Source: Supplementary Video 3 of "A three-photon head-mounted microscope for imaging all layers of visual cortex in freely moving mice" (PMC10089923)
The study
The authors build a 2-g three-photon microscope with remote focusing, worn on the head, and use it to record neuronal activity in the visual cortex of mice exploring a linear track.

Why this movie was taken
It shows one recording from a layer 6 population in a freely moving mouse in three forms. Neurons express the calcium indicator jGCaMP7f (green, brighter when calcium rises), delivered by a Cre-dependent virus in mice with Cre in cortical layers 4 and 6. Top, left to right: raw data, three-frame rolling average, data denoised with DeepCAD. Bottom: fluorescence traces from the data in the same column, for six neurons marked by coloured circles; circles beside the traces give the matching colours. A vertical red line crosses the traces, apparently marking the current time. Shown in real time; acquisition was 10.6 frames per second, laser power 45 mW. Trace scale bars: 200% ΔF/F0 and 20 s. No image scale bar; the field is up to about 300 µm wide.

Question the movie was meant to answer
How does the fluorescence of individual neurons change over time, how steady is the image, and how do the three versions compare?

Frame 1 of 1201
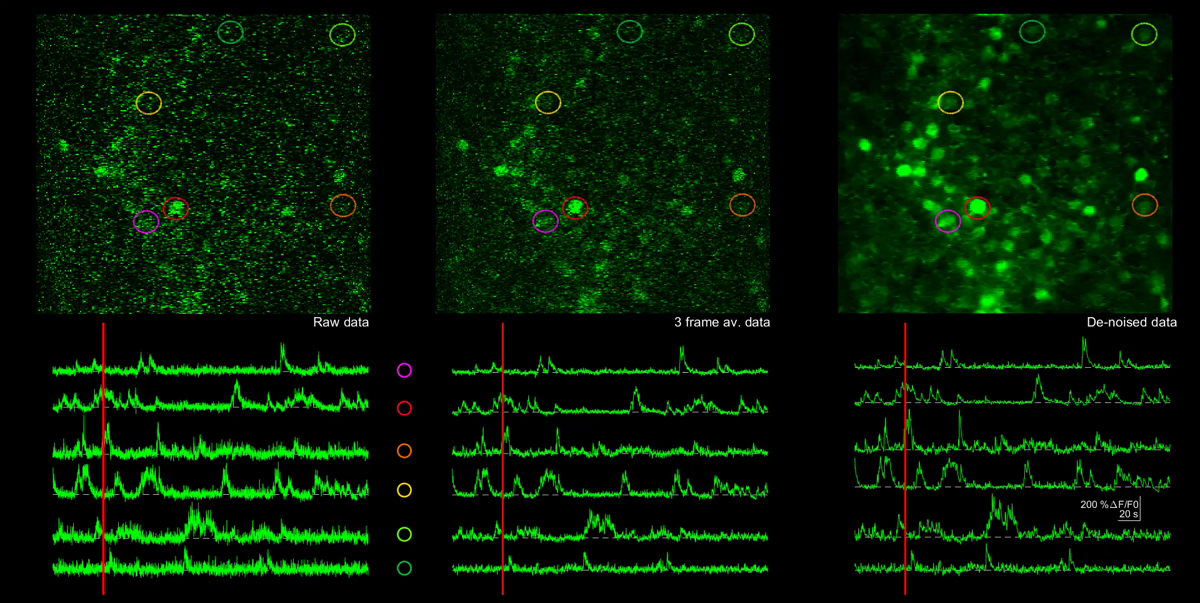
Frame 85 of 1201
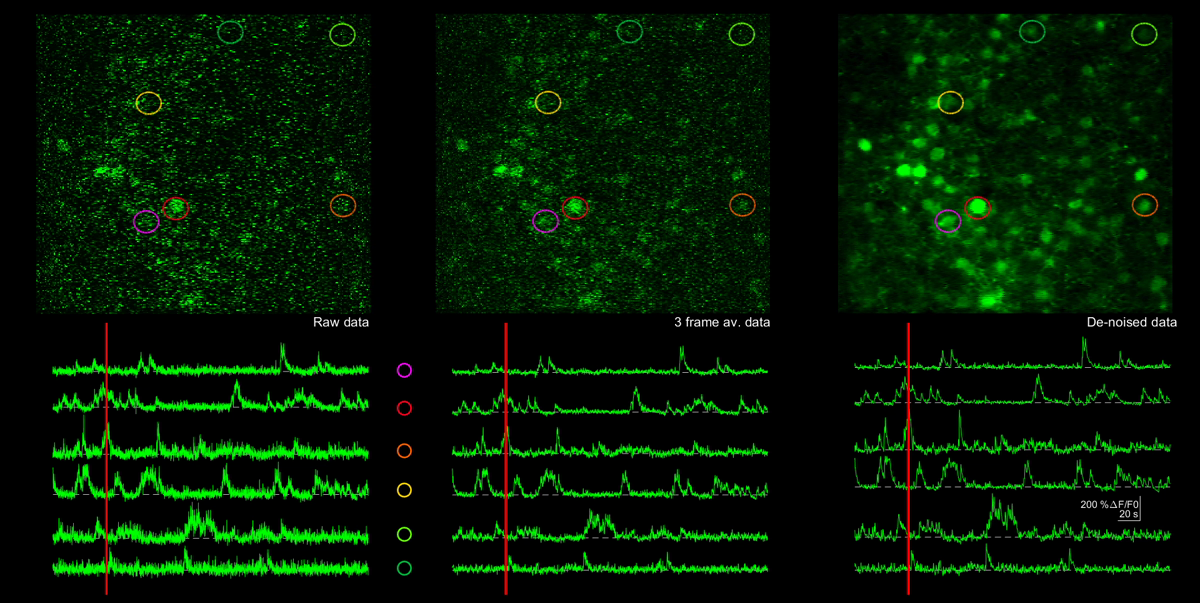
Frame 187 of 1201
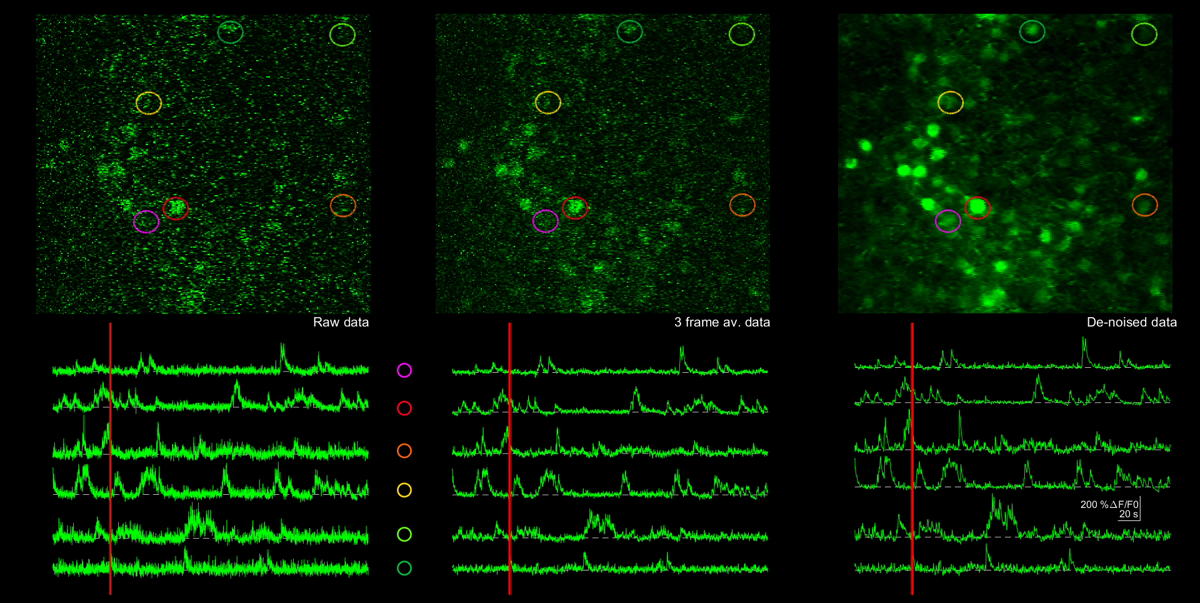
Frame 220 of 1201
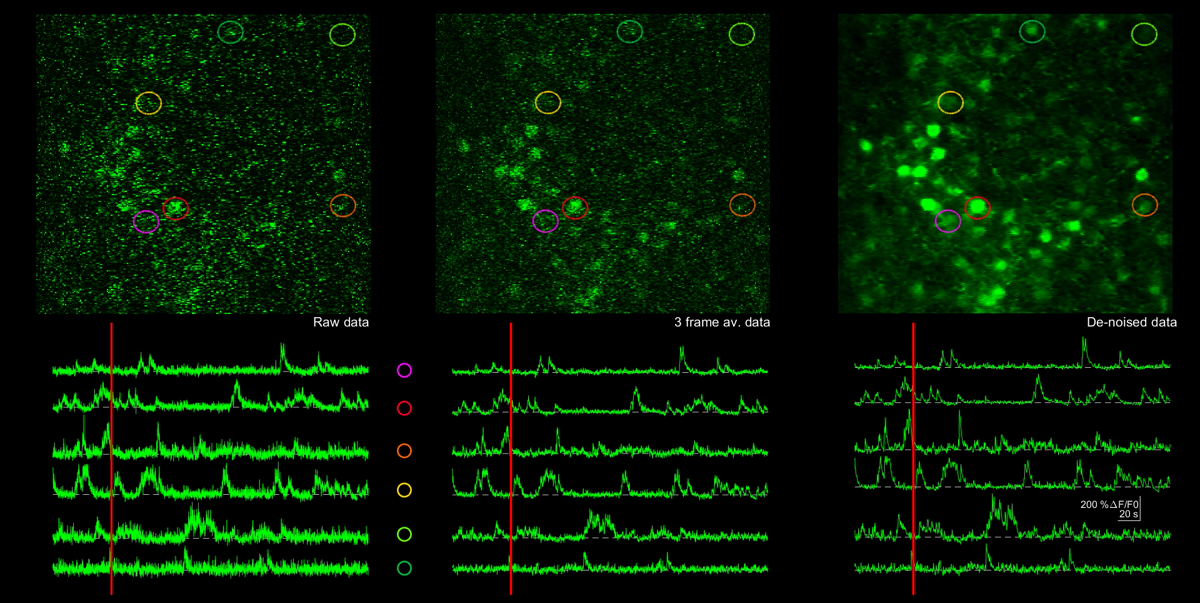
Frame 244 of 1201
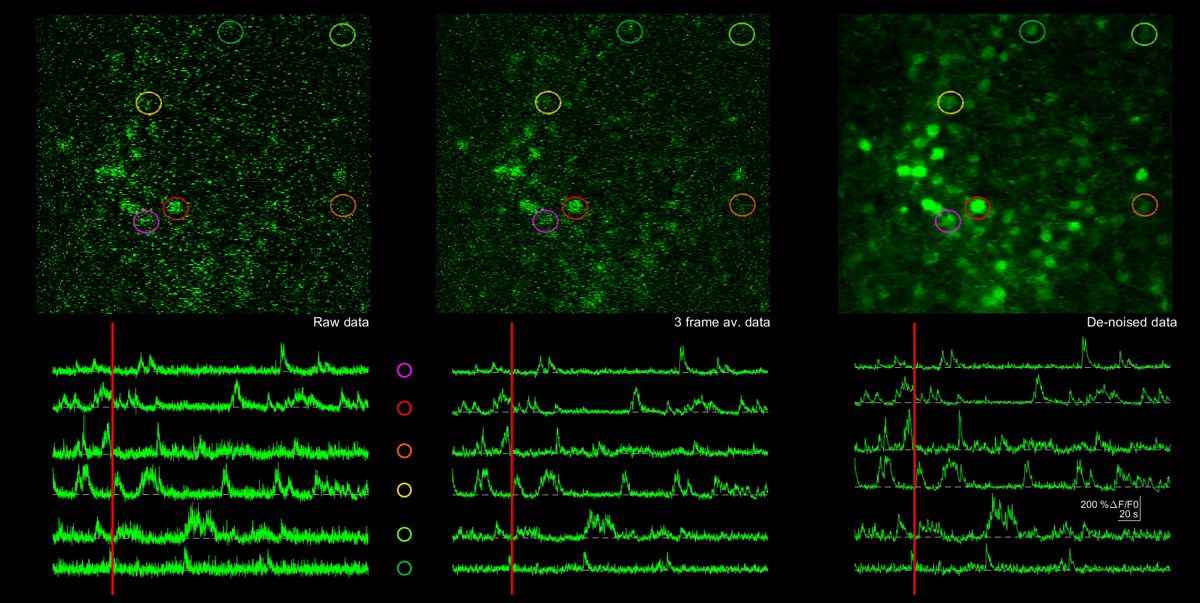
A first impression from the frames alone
The starting population pattern is largely reinstated about 24 s later. Seen: in the denoised view, frames 676-770 resemble frames 1-69. The same separated structures are bright in both epochs: second-trace soma, outer pair member, a soma near the fourth-trace neuron, the cell beside the third-trace neuron and the edge clump. Most are weaker for much of frames 304-637, although the cell beside the third-trace neuron is bright for part of that time. Inference: either a co-active ensemble returns with behaviour or visual scene, or the tissue drifts slowly in depth and comes back. The edge clump looks like out-of-focus tissue, so its participation favours drift, while the unequal onset times favour activity.

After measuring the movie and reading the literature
Brain activity pattern only partly returns later
In a deep layer of mouse visual cortex, 12 of the 28 nerve cells (of 112 measured) that were bright at the start brightened again about 23 seconds later, a partial return seen once that this short clip cannot separate from chance overlap.

The decisive tests could not be run: there is no behaviour record or structural z-stack for this clip, and the pattern returns only once. The repeat test in Video 5, and the search over epochs here, did not support a distinct return.

What is seen is a shifting population. Different layer 6 cells are bright at different moments of a clip lasting about 40 s. Frames near 676-772 do resemble the opening more than the interval does, in raw data and without relying on the named cells. "Largely reinstated" is too strong. Of 112 cells, 28 are raised at the start and 12 of those are raised again; 16 are not, and 9 new cells join. Of five named structures, three return. The second-trace soma and outer pair member regain a little over a third of their lost brightness. The edge clump rises only later and weakly, and the circled third-trace neuron, active at the start, stays silent.

Is it more than coincidence? At the reader's chosen epochs, yes by a small margin: 12 shared cells against a null 95th percentile of 11, and the excess survives removal of field-wide brightness. But those epochs were picked because they looked alike. Searching all widely separated epochs, independent cells match as well in 9-20% of shuffles. My first check of that test's power was too generous. A fairer one finds strong returns (70% or more) but misses 20-30% ones. A weak return remains possible.

Depth drift is less likely but not excluded. Against it, neighbouring cells change in opposite directions and most bright cell bodies keep their width. For it, fine texture between cells is slightly more alike at the two epochs than otherwise, and background brightness partly recovers; neuropil activity could do the same. Deliberate refocusing in Video 2 disturbs the image much more, though that control is not matched.

The best account (inference, about 60%) is ordinary activity: neurons with multi-second bouts that partly coincide, perhaps under weak common drive. The movie's traces, Fig. 2 and Supplementary Figs 6, 8 and 12 show such bouts. The paper does not discuss this return; Fig. 5a shows layer 6 groups returning with darkness. Recurring ensembles in visual cortex are established in layer 2/3. Only a layer 6, freely moving case would be new. The full recording aligned to behaviour, with several returns, could test it.

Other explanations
(1) A co-active layer 6 subset returns with behaviour or scene. About 27%. For: 12 of 28 opening cells return; fixed-epoch test passed before and after common-mode removal; not carried by the named cells alone. Against: p = 0.09-0.20 after search; one event; Video 5 negative. No behaviour test possible.

(2) Slow axial drift and return. About 10%. The decisive test, depth registration to a z-stack, could not be run.
For:
- Between-cell texture: B is the epoch most like A, both raw (0.69 against 0.57-0.64) and mean-subtracted (0.02 against -0.05 to -0.27).
- Neuropil and quiet-cell brightness are high in A, lower in the interval and partly recover around B.
- B-I changes are borderline clustered at under 25 px (Moran p = 0.06).
Neuropil calcium or illumination could give the first two as well.
Against:
- A-I changes are not clustered (p = 0.50, 0.69), nor B-I at 45 px (p = 0.60).
- Most measured soma widths stay within 0.1-0.3 px; an overlay-circle spot and the clump vary more.
- Cells move in opposite directions, with neighbours diverging.
- Image correlation between successive blocks is 0.84-0.91 here; in Video 2 it falls to 0.42-0.6 in some blocks during refocusing, an unmatched control that includes lateral motion.
A shift of a few micrometres, below the 9-19 um axial resolution, is not excluded.

(3) Denoising, lateral motion, bleaching, repeated frames. About 3%. Seen in raw; residual shift at most 0.3 px; no duplicates in the first 60 frame pairs checked; saturation 0.03%. The roughly 10% decline makes early epochs alike, but detrending leaves 0.25.

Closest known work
Nearest: PMC8376248 (passages opened): ensembles in mouse visual cortex recur within and across sessions, tested against shuffles. Same kind of event; differs in being layer 2/3, head-fixed, with many repeats. What would be left as new is only the layer 6, freely moving case, which this clip does not establish.

PMC10089923 (source; opened): Fig. 5a, L6 subsets re-activate with repeated darkness; no short-term return analysed.

PMC7318612 (passages opened): axial motion can mimic behaviour-linked signal; synapses, corrected with a reference volume.

PMC13345954 (passages opened): multiplane microscope in freely moving mice, similar transients in the same neurons days apart; the passages read do not analyse short-term return.

PMC6329792 (abstract only): three-photon imaging of all V1 layers in awake mice.

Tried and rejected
Lateral-shift and duplicate checks (no explanation). Detrending, surround subtraction, three common-mode removals, dropping named cells (likeness persists; weakest 0.08 after regressing out neuropil). Circular-shift and phase-random nulls with search (not significant). First injected-pattern control withdrawn as too easy and replaced by one with independent noise, which shows that weak returns are missed. Texture, soma width, clustering and Video 2 focus tests (mixed, mostly against drift). Digitised traces (red-orange r about 0.3; crude, fifth trace contaminated by scale-bar text). Video 5 repeat (negative). Side-by-side mean images of Videos 3-5 (not registered; no evident match, so no behaviour could be attached).

